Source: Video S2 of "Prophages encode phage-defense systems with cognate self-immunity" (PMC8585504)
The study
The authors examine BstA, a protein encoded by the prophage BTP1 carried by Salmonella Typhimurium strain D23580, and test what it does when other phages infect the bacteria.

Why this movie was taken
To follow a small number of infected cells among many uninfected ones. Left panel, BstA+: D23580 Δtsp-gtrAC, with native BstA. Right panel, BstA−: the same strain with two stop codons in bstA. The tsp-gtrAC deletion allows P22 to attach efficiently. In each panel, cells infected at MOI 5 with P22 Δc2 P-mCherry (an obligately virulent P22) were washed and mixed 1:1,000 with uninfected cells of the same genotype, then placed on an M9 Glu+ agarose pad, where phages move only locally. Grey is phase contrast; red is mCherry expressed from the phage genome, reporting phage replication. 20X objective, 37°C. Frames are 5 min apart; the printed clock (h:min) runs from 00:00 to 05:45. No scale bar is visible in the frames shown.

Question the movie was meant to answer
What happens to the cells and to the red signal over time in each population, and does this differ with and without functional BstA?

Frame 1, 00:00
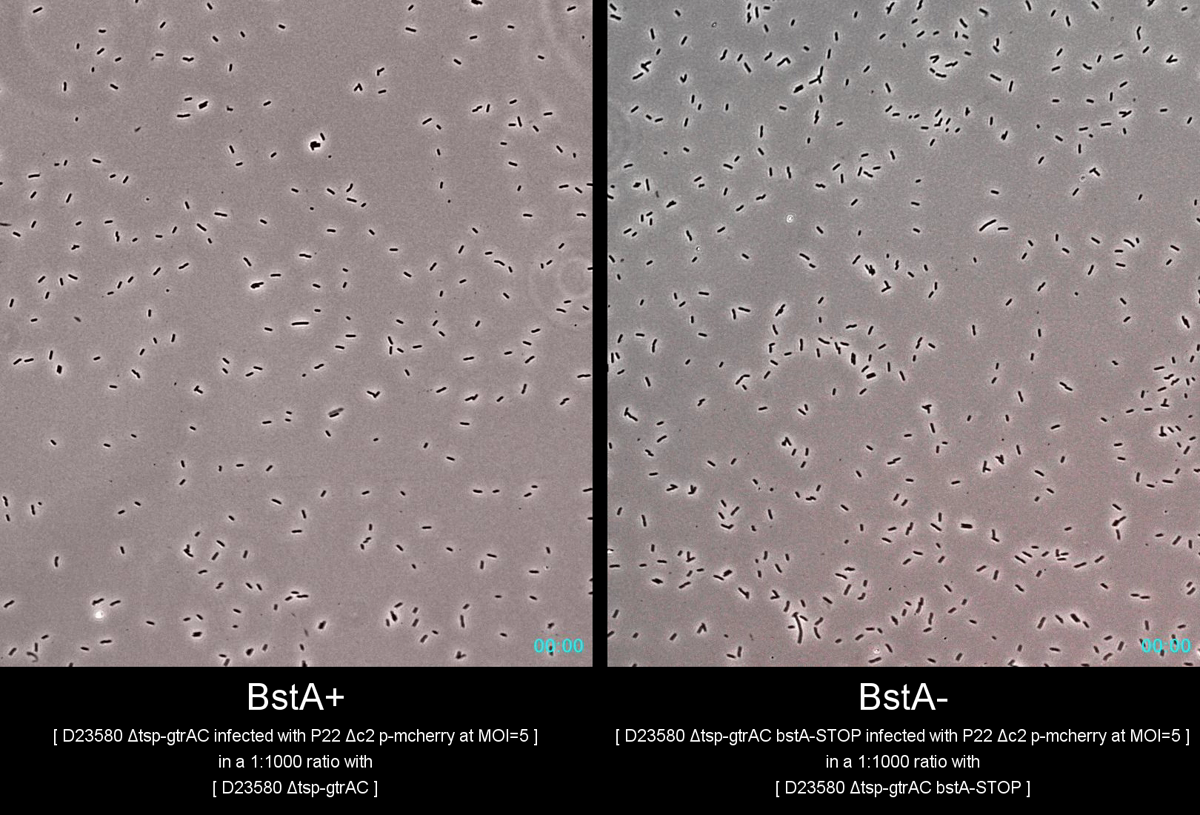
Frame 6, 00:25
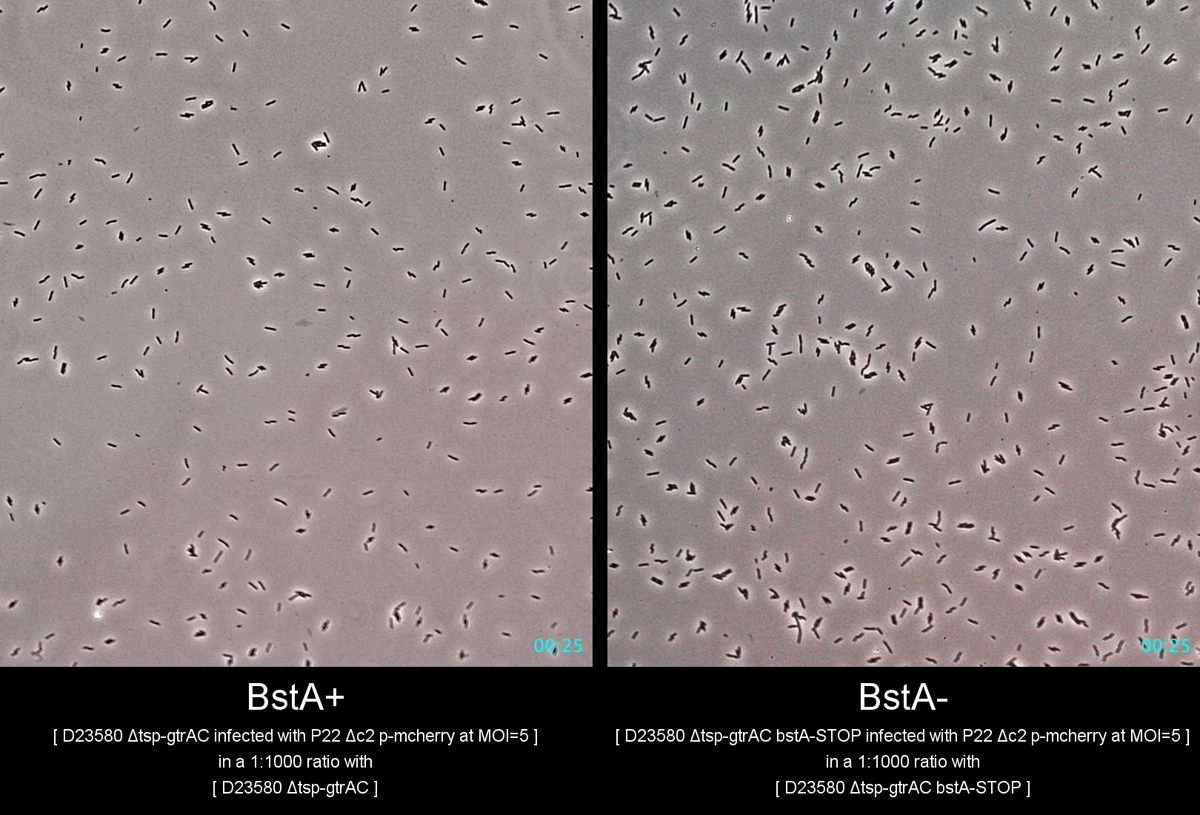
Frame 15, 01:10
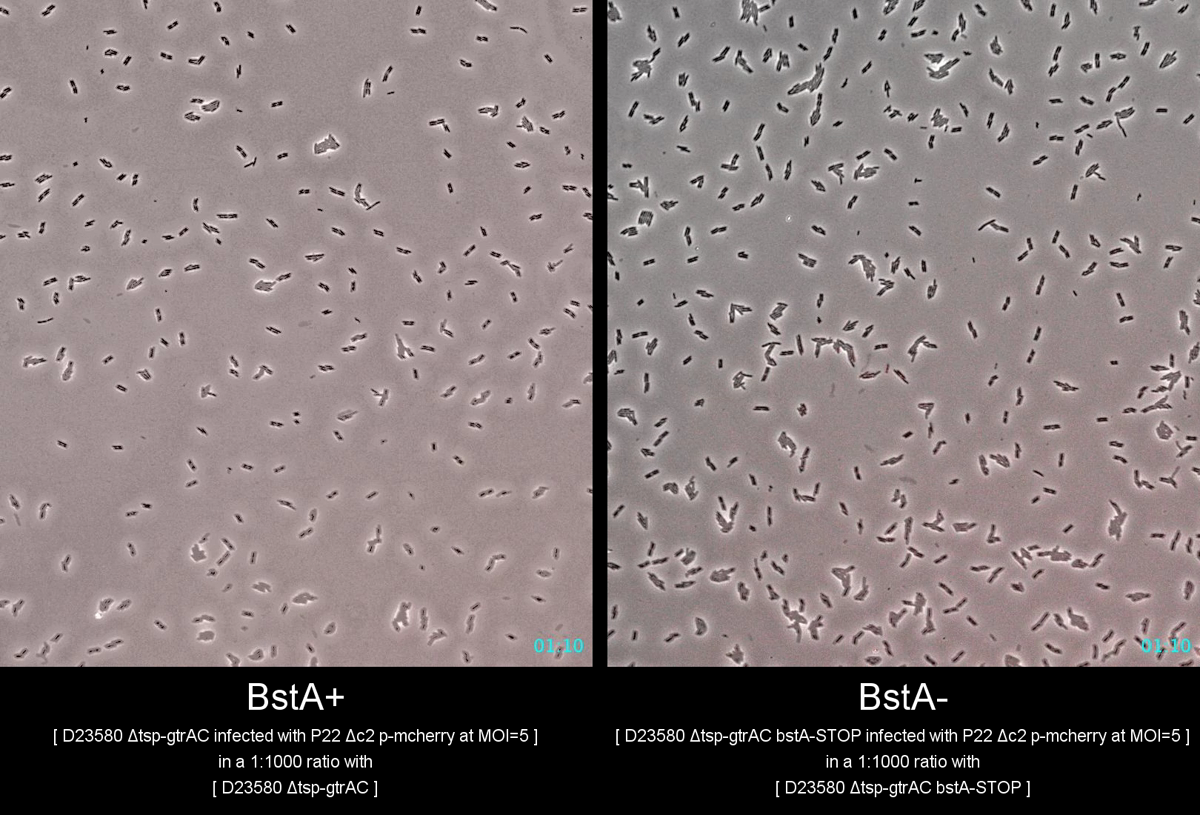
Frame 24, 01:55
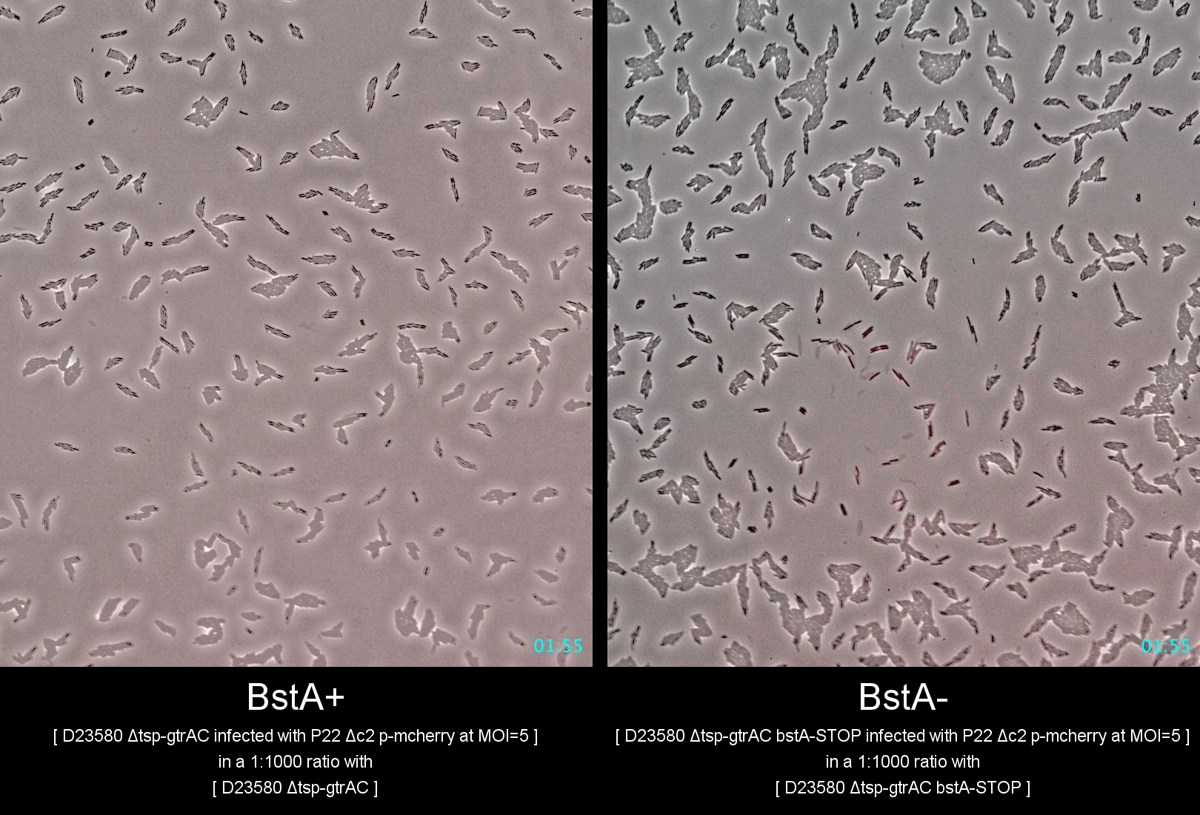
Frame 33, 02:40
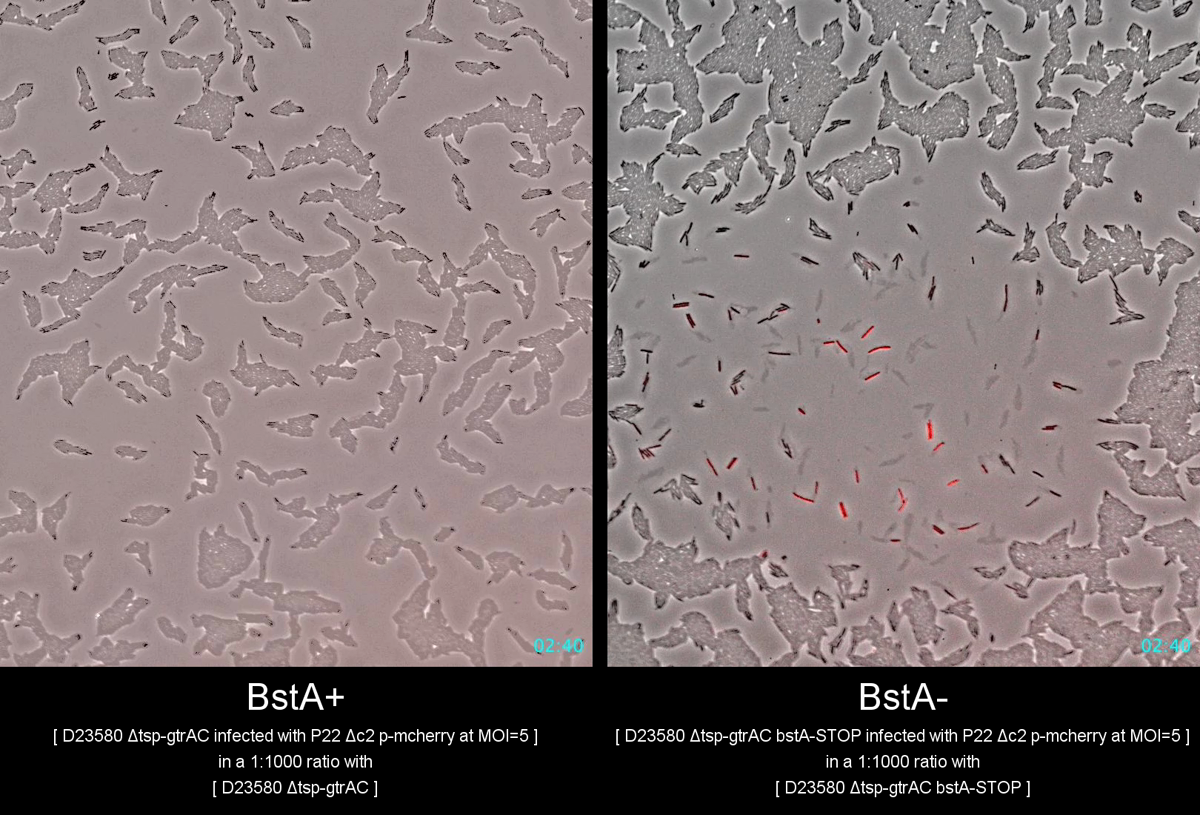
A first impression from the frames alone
Matched early lyses with opposite outcomes: a dead end in BstA+, an epidemic in BstA−. Seen: one non-growing rod lyses by 00:25 in BstA+ and one by 00:20 in BstA−, neither with detectable mCherry. Neighbours of the BstA− ghost lyse from about 01:00, while neighbours of the BstA+ ghost keep dividing and later form a lawn. Inference: BstA may not save the infected cell but may stop it releasing infectious phage (abortive infection). If so, lysis would be uncoupled from virion production, because the cell still bursts on a normal schedule. Caveats: one candidate per field, its infection is unconfirmed, spontaneous BTP1 induction could also lyse it, and the BstA− field starts denser.

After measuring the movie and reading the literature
Early bursts: dead end versus epidemic, already published
One bacterium bursts early in each panel: with the BstA protein no neighbour was seen to follow in the first two hours, and without BstA a spreading wave of infection follows, which is what the paper itself reports.

What the movie cannot show comes first: nothing here labels the founders, and no pad without P22 or BTP1 is available. Whether the BstA+ rod was infected, and whether it released phage, is untested.

What is seen is one early lysis per panel. A long BstA+ rod becomes a ghost between 00:20 and 00:25, and an ordinary-sized BstA- rod between 00:15 and 00:20. Neither is red above background, although red secondary cells are readily measured from about 01:15. The description 'non-growing' does not hold up: 37 of 205 BstA+ cells grew no more in area than the long rod, and the BstA- rod lengthened almost normally.

The outcomes are opposite. Around the BstA- ghost, cells lyse from 01:00 and a cleared zone spreads. Around the BstA+ ghost, 0 further lyses were confirmed over two hours; all 8 other candidates were colony-edge changes. Area near that ghost doubled, as it did further out. The detector is imperfect inside colonies and missed at least one gradual lysis. BstA+ also starts sparser, with 2 against 6 neighbours within 40 pixels but 10 against 13 within 60.

Abortive infection is the best explanation, and it is the paper's own, stated for this video in the text, Figure 4D and legend. Its support comes mostly from elsewhere: the replication and survival assays, the DNA blots, lysis of prophage-free BstA cells, and Video S1, where 159 of 167 BstA+ and 146 of 150 BstA- cells lyse. Uncoupling of lysis from progeny is already discussed there, with its mechanism open.

The main rival for this single rod is spontaneous BTP1 induction, estimated at 0.2% of cells, about as common as the seeded founders. Founders were recognised afterwards from early lysis. Timing favours P22, at perhaps 70%. The BstA- founder is secure because the epidemic starts beside it.

The claim of a normal lysis schedule is approximate. In Video S1 3 of 167 BstA+ cells against 16 of 150 BstA- cells had lysed by 42 minutes, with medians of 63 and 60, and the early lag recurs in all four quadrants. An earlier detector found no significant overall difference, there is one field per strain, and the cutoff was chosen afterwards. It is a lead only.

Verdict: real and correctly read in outline, but already the source paper's headline for this movie.

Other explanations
1. Spontaneous BTP1 induction of the BstA+ rod, about 23% for this one cell. For: estimated induction ~0.2% of cells (PMC5322425), i.e. about 0.5 per 267, comparable with ~0.27 expected founders at 1:1,000; immune neighbours would grow on after a BTP1 burst (inference); odd length. Against: lysis within 5-10 min of the BstA- founder; 0 further confirmed lyses in BstA+ over 2 h, with imperfect recall. It cannot explain the bulk assays or lysis of the prophage-free strain. Not tested: no BTP1-free or P22-free pad is available. 
2. Lower density limits spread in BstA+, about 5%. For: 2 against 6 neighbours within 40 px. Against: 10 against 13 within 60 px, nearest 22 against 17 px; BstA- lyses did reach about 60 px by 01:05; liquid assay agrees with BstA. 
3. Focus or detection artefact, under 3%: abrupt one-frame loss with a persistent ghost and no jump in frame differences. 
4. Unrelated death of an abnormal long cell, about 5%; not excluded. Long cells are not generally early: those in Video S1 BstA+ lysed at 51-141 min.

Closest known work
Nearest: PMC8585504 (source, opened): same movie, observation and interpretation; nothing of the main finding is left as new, only an unreplicated hint of an early lysis lag in Video S1. 
PMC5322425 (opened in passages): BTP1 spontaneous induction ~0.2%; supplies the rival. 
PMC12111858 (opened in passages): IbfA abortive infection of a P22-like phage in Salmonella, but without detectable lysis. 
PMC11364771 (opened in passages): Tai; cultures lyse at high MOI and tailless phages are made; a later step is blocked. 
PMC10127798 (opened in passages): Staphylococcus aureus prophage abortive protein with population immunity; live/dead staining, not single founders. 
Searches: checks.

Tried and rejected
A check detector missed the BstA- founder and flagged edge drift; replaced by a check. A check last-dark-frame measure was invalid: dark remnants counted as alive (78% and 70%). A check detector missed lyses leaving dense remnants (148/167, 117/150) and found no significant overall timing difference (p=0.35; KS 0.16). A check detector recovered 159/167 and 146/150: rank test p=0.003, KS p=0.10, Fisher p=0.001 at 42 min, 0.027 at 48, 0.056 at 60; cutoffs chosen after the fact, cells not independent. A check quadrants keep the early lag but cannot replace a second field. Non-growth as a founder marker: rejected. Dark-pixel counts rejected because colonies turn grey. Absolute timing S1 against S2: not compared; 0 of 317 S1 cells lysed by 30 min while S2 founders lysed at 15-25 min, and this mismatch is unexplained though preparation differs.

